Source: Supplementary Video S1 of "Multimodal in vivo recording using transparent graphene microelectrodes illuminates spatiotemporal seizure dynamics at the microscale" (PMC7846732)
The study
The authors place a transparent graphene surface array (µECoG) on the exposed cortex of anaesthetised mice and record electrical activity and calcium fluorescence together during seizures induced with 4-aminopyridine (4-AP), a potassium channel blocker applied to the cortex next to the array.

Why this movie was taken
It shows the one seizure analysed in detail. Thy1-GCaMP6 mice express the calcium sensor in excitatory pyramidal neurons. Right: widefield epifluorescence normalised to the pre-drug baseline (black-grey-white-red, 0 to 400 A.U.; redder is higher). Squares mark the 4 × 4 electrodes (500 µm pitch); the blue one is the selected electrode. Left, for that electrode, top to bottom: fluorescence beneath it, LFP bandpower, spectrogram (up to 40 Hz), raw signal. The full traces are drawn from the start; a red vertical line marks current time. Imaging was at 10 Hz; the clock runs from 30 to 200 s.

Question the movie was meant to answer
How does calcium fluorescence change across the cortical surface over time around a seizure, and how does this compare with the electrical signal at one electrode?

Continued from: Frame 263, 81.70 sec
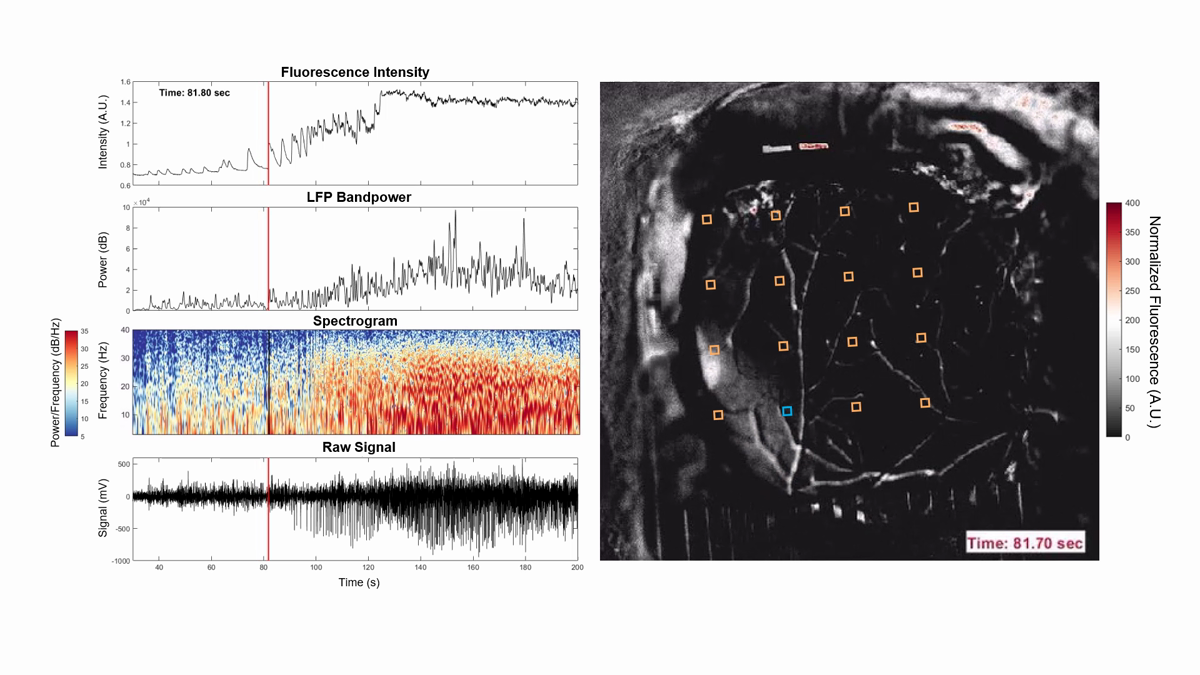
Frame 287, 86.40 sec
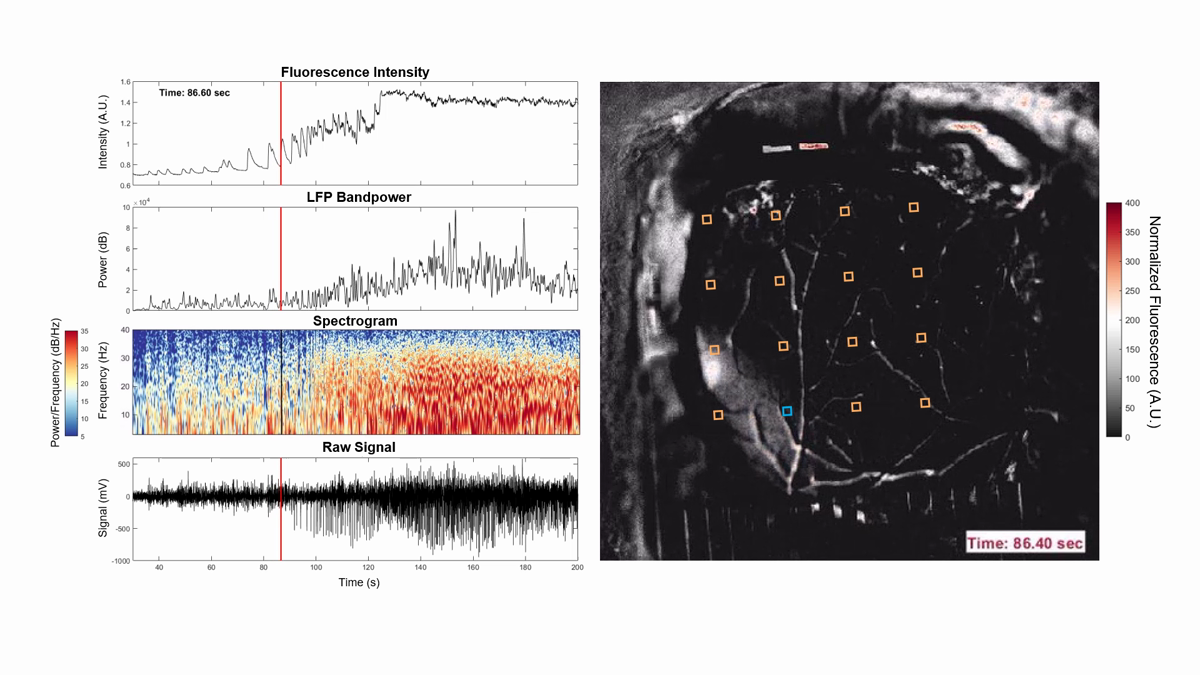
Pyramidal cells in and around the focus fire their strongest burst so far, then largely recover within about four seconds. By 82.4 s the core below the second-lowest outermost electrode and the cortex from the lowest outermost electrode to just beyond the selected one are almost equally bright. A weaker rise fills the second column and crosses the large vessel toward the third column at its lower end. The highest values over vessels there probably come from nearby neurons' scattered light, exaggerated by dividing by a dim baseline.

The decline pauses from about 82.9 to 83.7 s, with a shoulder in the selected electrode's fluorescence and a second small bandpower peak, so a weaker second discharge probably follows on the first. The second column is dark again by about 84.2 s, the lower territory fades more slowly, and the core persists. Recruited cortex can thus match the focus during a burst, but does not yet hold its calcium up afterwards. The bandpower peaks are slightly larger than before but still modest. At 86.4 s the map has not relit, but the trace cursor, 0.2 s ahead, is on another steep rise, only about five seconds after the last, so recovery is being cut shorter.

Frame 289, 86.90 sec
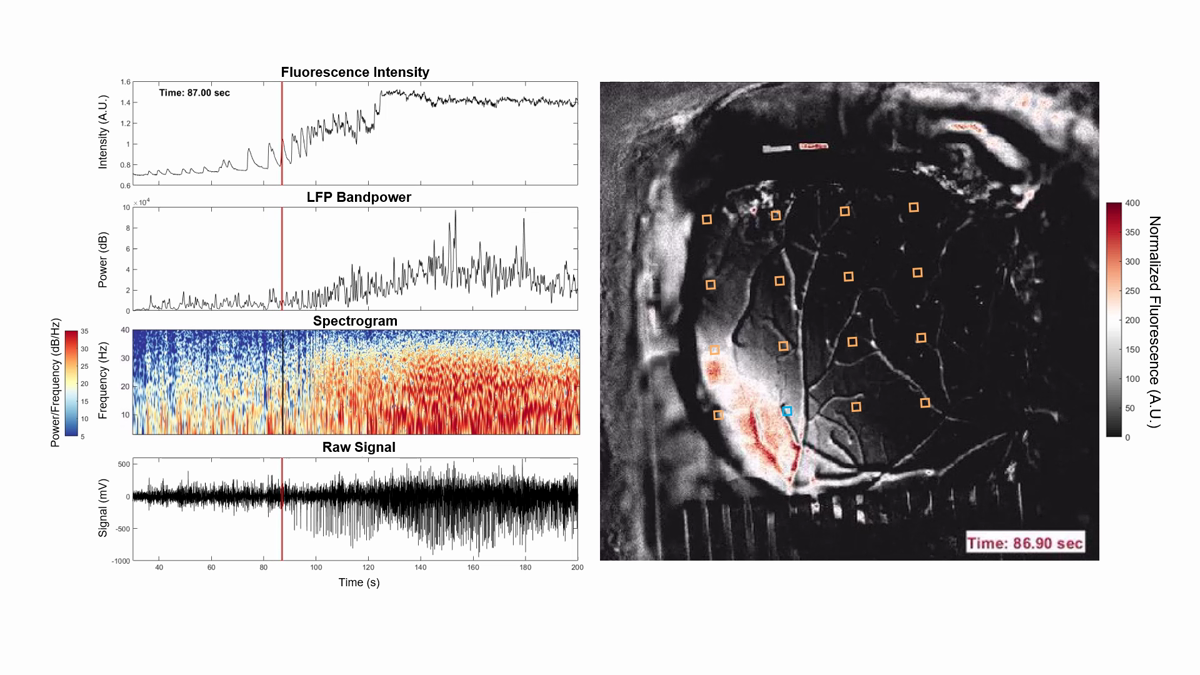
Pyramidal cells in and around the focus discharge together again, and within half a second calcium rises across at least as much cortex as in the previous burst. The territory between the lowest outermost electrode and the selected one makes a larger jump than the core, because it starts from a lower level, and ends about as bright. Its most intense streak follows a vessel, where scattered light over a dim baseline exaggerates the value, so the cells there need not be more active than those in the core. The near-equal peak suggests that recruited cortex now adds recurrent excitation of its own, but strong drive from the focus would look similar. A weaker rise fills much of the second column and crosses the large vessel toward the lowest third-column electrode. There, fine vessels show dark against brightened tissue, as expected if the calcium rise is in neurons around them.

Fluorescence at the selected electrode reaches about 1.0, while bandpower stays modest. Such a burst after only about five seconds corrects my 74.9 s emphasis on a long recovery: rest alone does not set burst size, and growing excitability or failing inhibition probably matters more. Farther cortex remains near the display floor.

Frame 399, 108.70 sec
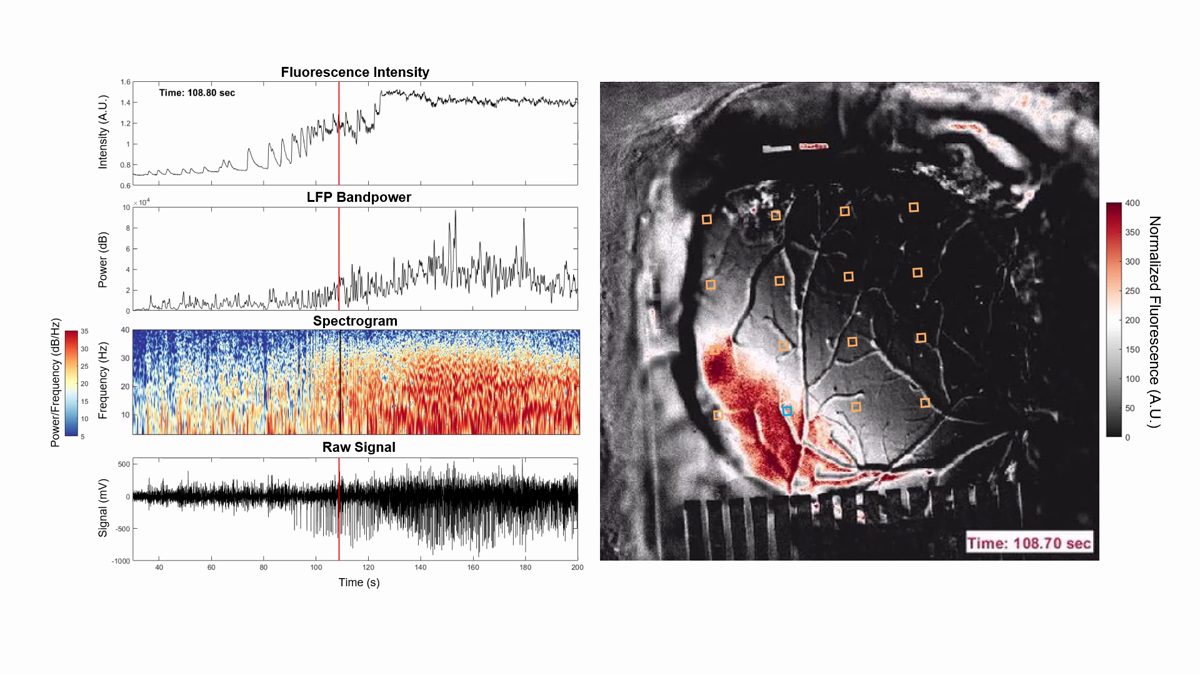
Pyramidal cells in the focus and its recruited surround fire faster and faster until separate bursts run together. New bursts peak near 91.3, 94.5, 97 and 98.5 s, first about three seconds apart and then little more than one, and each reaches higher than the bursts before 90 s. Recovery fails in step: only the core stays bright at 90.5 s, the surround falls back partly at 94.0 and 96.4 s, and from 98 s even its troughs match the peaks of a few bursts earlier. New calcium entry now probably outpaces clearance. The core and the territory around the selected electrode merge at the peaks, and by 108.7 s a weaker rise extends across the third column toward the lower fourth. The upper far cortex remains near the display floor.

Fluorescence at the selected electrode climbs in repeated steps to about 1.2. Large negative field deflections begin at about 92 s, probably synchronous excitatory currents, while bandpower and activity up to about 25–30 Hz increase mainly from around 100 s. Field power thus begins to follow calcium once discharges become frequent, suggesting seizure onset as inhibition and other burst-ending mechanisms are overwhelmed. Large dips still recur, as at 102.8 s, so the discharge is not yet continuous.

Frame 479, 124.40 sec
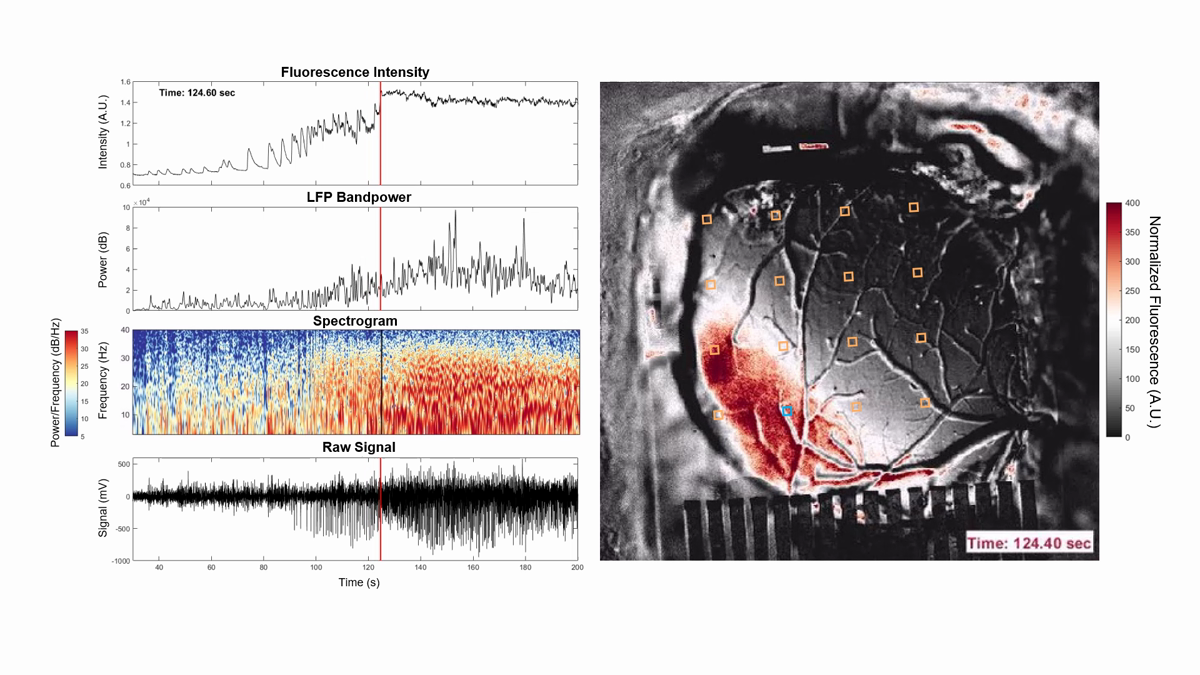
Pyramidal cells in the recruited cortex still wax and wane for several seconds, then join the focus in the widest discharge so far. Calcium around the selected electrode surges at 111.4 s and runs down to a deep trough at 115.4 s, when even the core dips briefly. It rebounds by 116.2 s, holds to about 118 s, and sags again to 119–122 s while the core stays bright. The surround therefore probably depends on repeated synaptic drive, and the core less so; both remain well above rest in the troughs.

The return comes in two steps. At about 122.4 s calcium rises together from the second-highest outermost electrode to the lower third and fourth columns and stays there instead of decaying; at 124.4 s a second step is under way. The hot territory now takes in the second-lowest outermost electrode and passes the selected one, with a weaker rise across the lower third column toward the fourth. Fluorescence at the selected electrode goes from about 1.1–1.2 to 1.35 and then toward 1.5, without a matching bandpower jump. Failing inhibition and accumulating extracellular potassium could have tipped the surround over, but neither is measured. Upper far cortex stays near the floor.

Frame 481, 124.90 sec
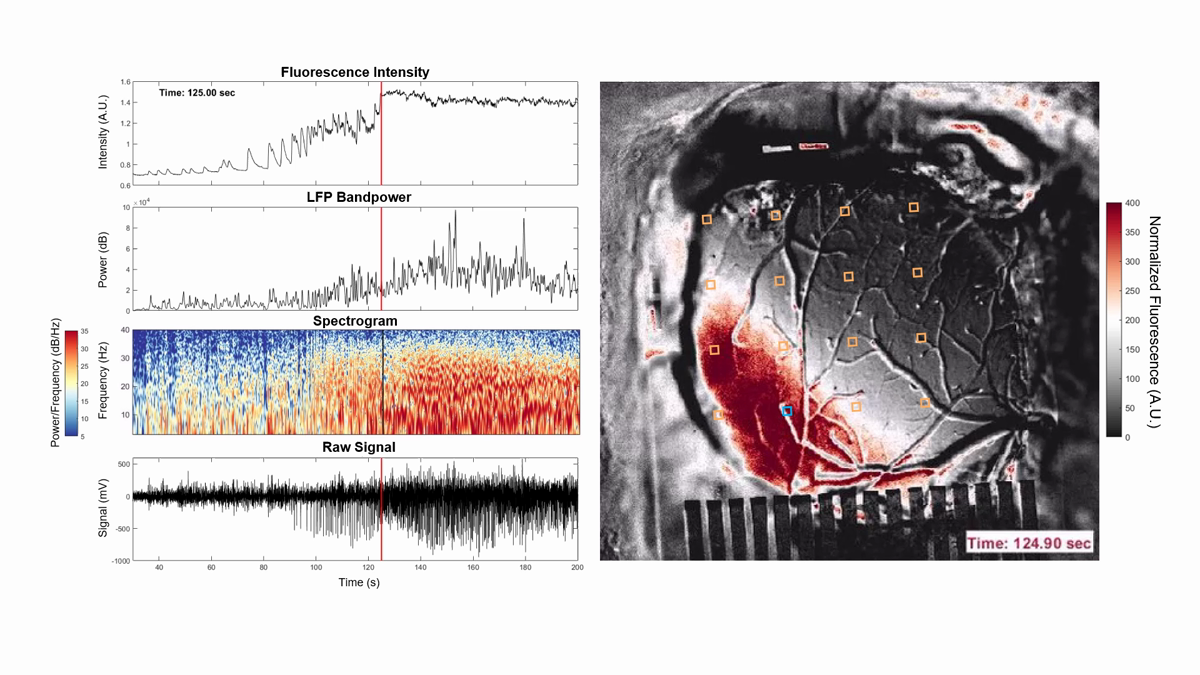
Pyramidal cells across the recruited territory are driven into a stronger common discharge, completing the step that was still under way at 124.4 s. Within half a second the separate core disappears into a nearly uniform calcium rise from the second-lowest outermost electrode to the selected one and below. Much of it is near the top of the scale, so differences within it may be hidden.

The strong rise also extends toward the second-column electrode above the selected one, up the outermost column and toward the lowest third-column electrode. Because the interior and margins brighten together, recurrent excitation probably strengthens the whole network rather than only pushing a front outward; this is too fast for spreading depolarisation, which travels millimetres per minute. Upper far cortex lifts slightly off the display floor, perhaps through weak synaptic drive or scattered light.

The selected electrode's fluorescence trace holds near 1.4–1.5 afterwards, marking a change to sustained calcium elevation. Bandpower shows no matching jump and builds only over later seconds.

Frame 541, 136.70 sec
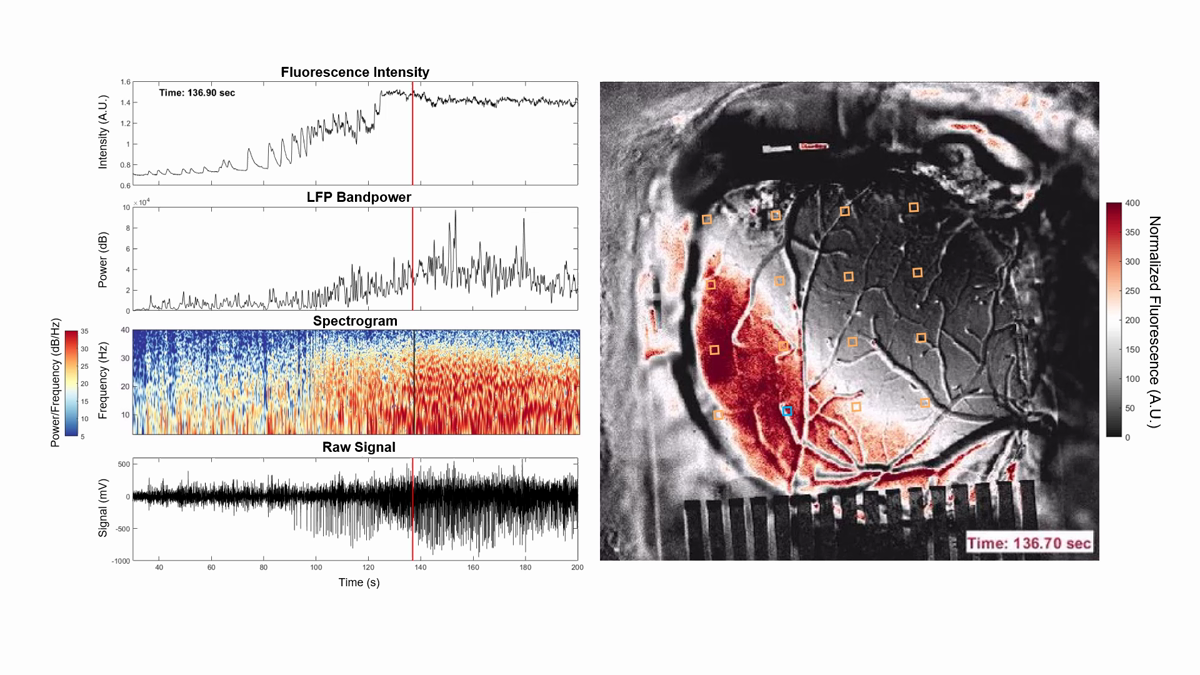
Pyramidal cells in the recruited cortex now stay in sustained discharge while the seizure slowly takes in neighbouring tissue. The whole-territory jump at 124.9 s gives way to a creeping margin: strong calcium elevation reaches the second-highest outermost electrode by about 130 s and passes it by 136.7 s. It also strengthens toward the lowest third-column electrode. The upper advance covers roughly 0.3 mm in 12 s, probably as local excitation wears down inhibition cell group by cell group. That is near spreading-depolarisation speed, but the growing field activity at the selected electrode argues against electrical silencing there; the advancing edge has no displayed trace.

Behind the margin, the lower territory dims slightly, perhaps from reduced calcium entry or more light-absorbing blood. Fluorescence at the selected electrode stays near 1.45–1.5 without deep troughs, so calcium entry and clearance probably roughly balance, although sensor saturation could contribute. Bandpower roughly doubles as large field deflections crowd together, suggesting stronger or better synchronised currents that the calcium plateau no longer reveals. Upper far cortex remains dim.

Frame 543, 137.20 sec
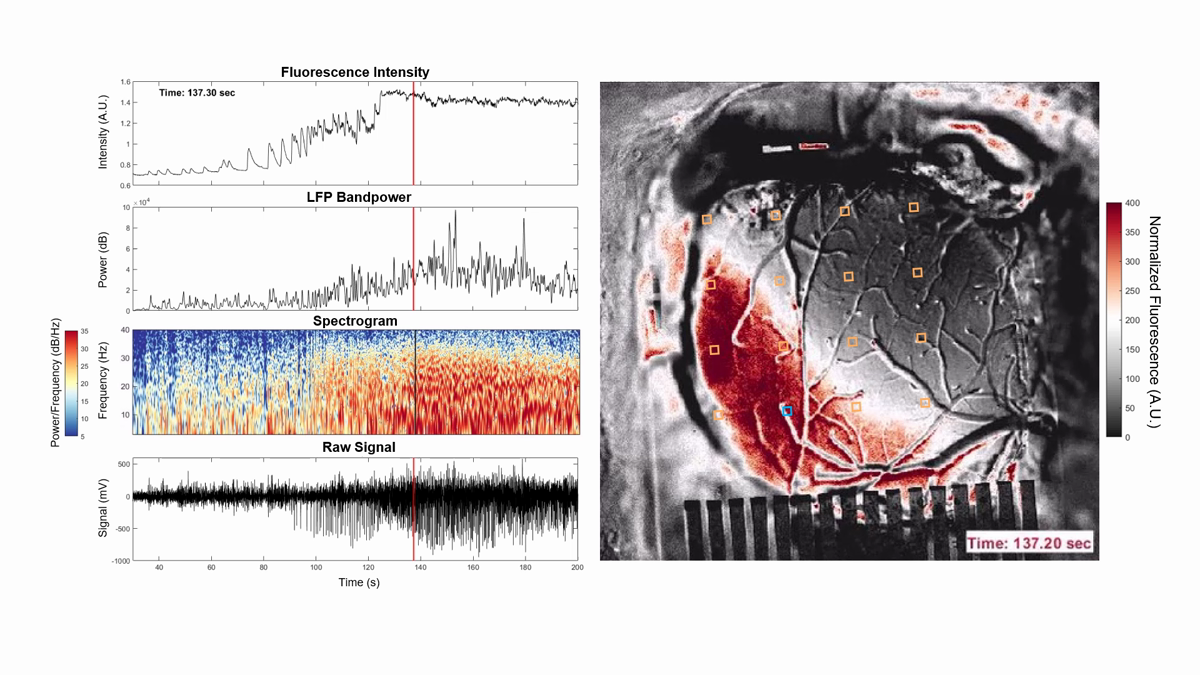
Pyramidal cells over a very wide area probably take part in a brief synchronous volley on top of the continuing seizure. Within half a second, calcium signal rises by a similar, small amount across the third and fourth columns, including the upper far cortex. The upper outermost column and the second column rise up to twice as much. Tissue beyond the exposed cortex brightens too, on the far side as much as the seizure's own margin. The core and the second-lowest outermost electrode are already at the top of the scale, so their share cannot be read. The border of the seizure hardly moves, so this is not the creeping advance of the last note.

The pattern resembles the widespread events before the seizure, which suggests that such cortex-wide bursts still occur around it. Output from the seizing cells along intracortical axons could also drive the far cortex. Light scattered from the seizing territory can blur the map over millimetres [PMC7647397], but it would weaken with distance, which the far-side rise does not. Blood-flow changes and spreading depolarisation are too slow. Fluorescence at the selected electrode shows only a small bump near 1.5, and bandpower shows no distinct step, so neither trace reports a new stage.

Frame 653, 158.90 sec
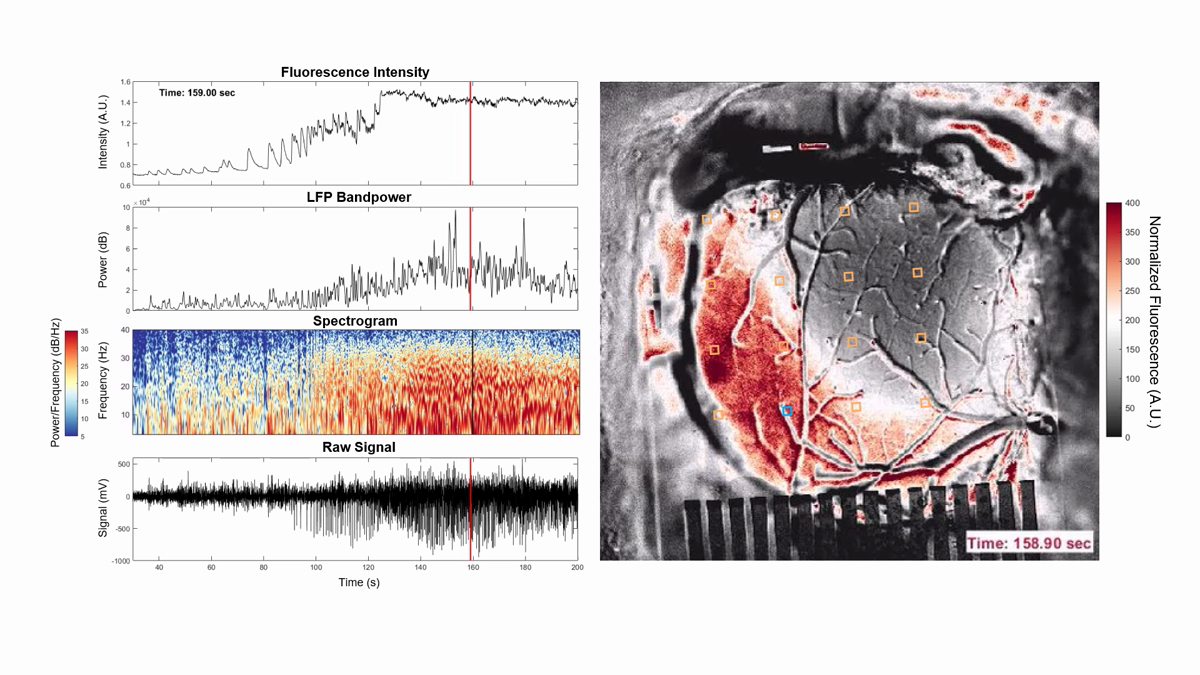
Pyramidal cells at the seizure's border are still being recruited, while those in the older territory settle into a slightly lower calcium level. Strong elevation creeps about 0.35 mm up the outermost column to its top electrode in nearly 22 s, slower than before, and the lower margin reaches toward the fourth column's lowest electrode. Local excitation is probably still wearing down inhibition.

The lower territory gradually dims, and fluorescence at the selected electrode slips from about 1.5 to 1.4; the core is at the top of the scale, so a fall there could be hidden. Yet bandpower climbs, peaks above 9 × 10⁴ near 153 s, then falls back to a still-high level. Silencing is therefore unlikely at this electrode; reduced calcium entry per spike or increased light-absorbing blood could explain the dimming, while better-synchronised currents strengthen the field.

Much of the widespread volley has faded by 138.8 s and a similar one follows near 141 s. Beneath these brief events the far upper cortex climbs steadily, its signal at the top of the third and fourth columns more than doubling by 158.9 s. That fits slowly growing synaptic drive or weakening inhibition rather than any single volley. Tissue beyond the fourth column brightens slowly as well, either through recruitment or an edge effect.

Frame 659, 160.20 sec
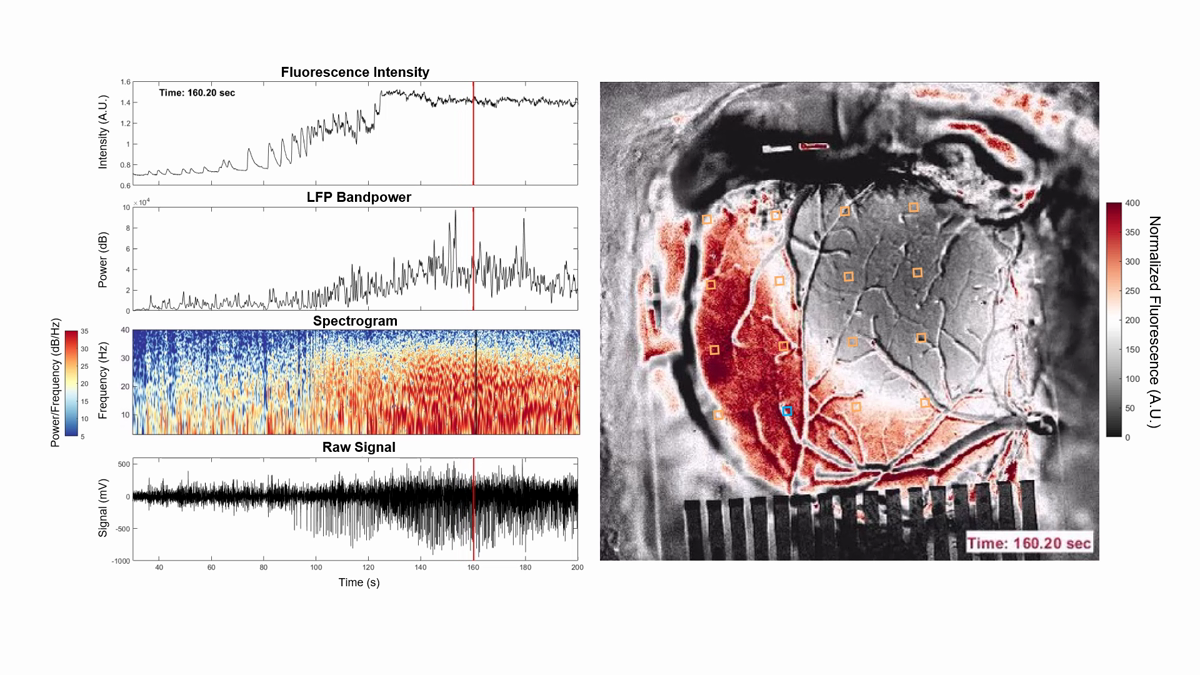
Pyramidal cells across the seizing territory fire more strongly together, and those at the top of the outer two columns respond most. Calcium sags slightly from 158.5 to about 159.8 s, then jumps by 160.2 s from the upper outermost column down past the selected electrode. Because old territory and margin brighten in one step, recurrent excitation or a shared volley probably synchronises the network, rather than a front sweeping through it. The far cortex and the tissue beyond the exposed brain rise as well, by roughly half as much, so part of the jump is again a widespread event. The extra rise around the top of the outermost and second columns is local, and suggests that cells at this margin are close to full recruitment.

The rebound shows that these cells can still admit more calcium and that GCaMP6 is not fully saturated where the scale can still be read. Part of the recent dimming was therefore a trough between stronger discharges, although slower blood absorption could still contribute. The selected electrode's fluorescence shows only a small bump near 1.45, and bandpower stays moderately high without a distinctive peak, so this is waxing within an ongoing seizure, not a new stage.

